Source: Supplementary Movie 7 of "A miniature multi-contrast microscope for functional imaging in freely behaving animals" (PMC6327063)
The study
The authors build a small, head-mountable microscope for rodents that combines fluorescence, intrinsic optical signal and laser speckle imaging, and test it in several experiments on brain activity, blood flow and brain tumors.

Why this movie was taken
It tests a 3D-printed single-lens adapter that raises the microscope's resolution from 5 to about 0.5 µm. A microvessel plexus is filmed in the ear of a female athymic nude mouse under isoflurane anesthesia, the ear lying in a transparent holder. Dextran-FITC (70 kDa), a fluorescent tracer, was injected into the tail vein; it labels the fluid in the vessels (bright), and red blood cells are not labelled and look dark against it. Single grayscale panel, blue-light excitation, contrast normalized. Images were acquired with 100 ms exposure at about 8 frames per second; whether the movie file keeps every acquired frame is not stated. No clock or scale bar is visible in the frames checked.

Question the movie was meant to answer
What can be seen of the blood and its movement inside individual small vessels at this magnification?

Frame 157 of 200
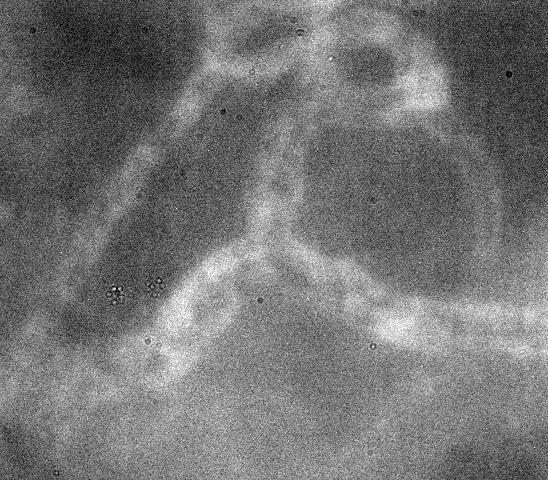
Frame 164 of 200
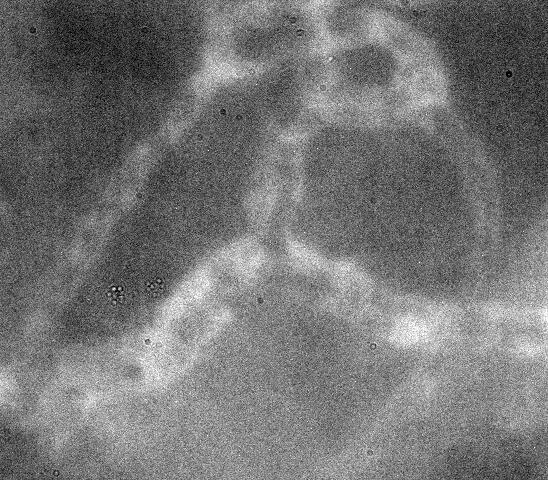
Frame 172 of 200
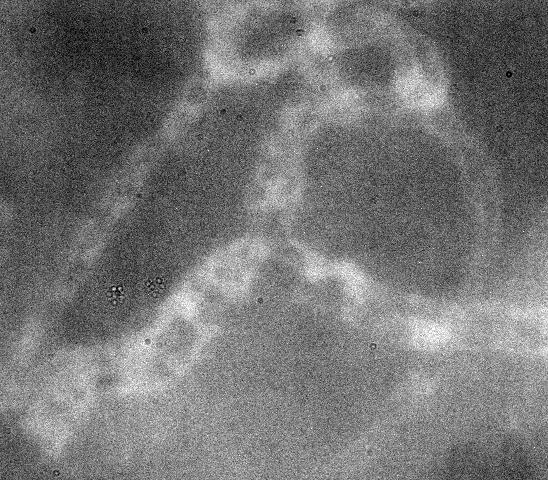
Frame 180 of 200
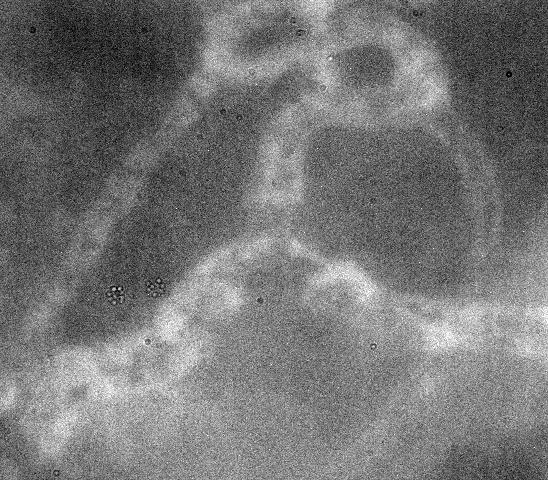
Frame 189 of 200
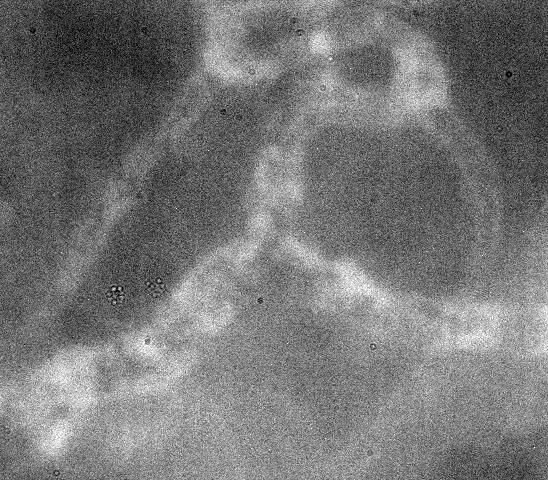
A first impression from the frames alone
The reversed limb heads to where the feeder begins, yet the feeder still climbs: a closed passive circuit is impossible. Seen: late in the movie the filled limb reaches the feeder's lower end and the two overlap in projection. Feeder plasma patches still climb away from that place, for example between frames 69 and 80 and between 114 and 125, and the notes report climbing to the end. Established: passive flow cannot run feeder to ring to branch to junction to limb and back to the feeder's base, because pressure would have to fall all the way round a closed circuit. Inference: the two vessels cross at different depths like an arteriole-venule pair, or they join only through a segment with a pressure drop outside view. Before the reversal both could have been supplied from one side, so the changed direction limits where the pressure shift arose.

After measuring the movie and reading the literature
Reversed vessel overlaps an upstream vessel, probably without feeding it
In one mouse ear movie, a small vessel reverses its flow and spreads, in the picture, over the entry end of a vessel further upstream, whose own flow does not turn; they probably cross or connect only out of view, but this flat movie cannot prove it.

Can a vessel that reverses late in this ear movie be joined to the base of the feeder that appears to supply it? No depth data exist, so the lumens themselves cannot be examined; what follows is one event in one animal.

The description holds. Plasma patches climb the feeder from the left edge in 16 of 16 windows, slowing from about 5 to 3 px/frame without turning. The limb creeps irregularly towards the junction, turns at about frames 80-90, and flows outward in 9 of 9 windows from frame 95. Its end brightens from about 95 to 187, and the dark gap to the feeder closes, mainly after frame 181. They meet in projection.

Streaks can be followed from the feeder through the left loop, the ring and the stem to the junction. With the limb flowing outward, a direct join would close a one-way circuit, which passive viscous flow forbids. That is established physics, and it applies only if every apparent link in the route is real; a crossing near the ring could break it.

Tracer evidence agrees with separation but is weaker than I first judged. Feeder patches follow the left edge by 6-7 frames in 3 of 3 windows, and the largest late patch appears at the edge while still separated from the limb. Two feeder points downstream stay at or below baseline in the last 20 frames. A positive control works for brightness: limb middle brightening is passed on to limb end. Against this, the patch correlations are modest even where vessels presumably join (0.24-0.57), only 7 of 15 feeder peaks have a clear edge precursor, the limb end also correlates above chance in frames 151-200 (r 0.55), and the feeder point nearest the site brightens in the last 10 frames. After full contact only some 10-15 frames remain to see exchange.

I therefore put about 0.8 on no direct join at this site. Whether the vessels cross at different depths or connect out of view is untested. An arteriole-venule pair is unsupported: feeder speed, roughly 12-20 um/s by the Fig. 7d scale and times (calibration inferred), lies within the capillary/venule range reported for mouse ear (PMC6048163). Nor does the argument place the pressure change: the right trunk slows from about 7 to 2 px/frame while the stem speeds up, which fits a change beyond either vessel.

The parts of the paper and supplements read, and Fig. 7, do not report this. The nearest paper reverses skin flow by ablation and infers edge pressures from directions (PMC11021487). No other movie shows the site.

This is a sound but ordinary caution against reading a flat image as a wiring diagram.

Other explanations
1) Direct lumen join with limb blood entering the feeder. For: limb-end correlation r 0.55 in 151-200, late rise at (14,368), contact in projection. Against: pressure rule if the route is continuous; no brightening at (24,352) or (35,335); the late big patch first appears at the edge, separate from the limb; r 0.55 rests largely on that single patch coinciding with limb filling (inference). About 0.08.
2) The feeder-ring-stem route is broken by a false crossing, so there is no circuit and the pressure rule says nothing about this site. For: vessels cross near (315,45) and the left side of the ring gave nearly vertical streaks; feeder-top to lower-band correlation is weak after frame 95 (0.24). Against: continuous kymograph streaks along the route. About 0.1-0.15; it would not itself imply a join.
3) Direction aliasing. Against: continuous streaks, 16 of 16 and 9 of 9 windows of one sign. Under 0.02 for feeder and limb.
4) Limb filling is focus or display change. Against: dark gaps and bright patches travel along the limb. Under 0.05.
5) Cause of reversal: holder compression, vasomotion, a cell plug or outflow change cannot be separated. The right trunk slows from about 7 to 2.0 px/frame while the stem goes from about 5 to 8; either a rise beyond the trunk or a fall beyond the limb fits.

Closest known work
PMC11021487 (opened), nearest: mouse skin networks where ablation reverses flow in arteries and veins, arterial and venous nets traced separately, and unknown edge pressures estimated from flow directions alone. Same: skin flow reversal, direction used to constrain pressure outside the field. Left as new: only a spontaneous case within one short movie, applied to one apparent overlap.
PMC6048163 (opened): mouse ear dermis, vessel classes by speed and flow direction; no reversal in passages read.
PMC5347440 (opened): cortical flow simulation; passages returned had nothing on reversal.
PMC5301488 (not opened, abstract): projection artefacts between vessel layers in retinal angiography.

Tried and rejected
First velocity script gave no output, replaced by a check. My first draft treated lack of tracer exchange as strong evidence; the controls and transit-time check in a check show it is weak, so the probability was lowered from 0.9 to 0.8. Early limb-end/feeder-edge correlation (r 0.62, edge leading by 4 frames) and early gap correlations at lag 2 are probably glow from the nearby feeder, not proven. Lag maps show a moving source at the edge but also weak scattered correlation over the limb end. Ring left-side kymographs suggested a second closed circuit but could not be read safely. Join-test path P8 shows limb features advancing toward the feeder base: overlap confirmed, entry not testable. Movie 6 unsuitable.

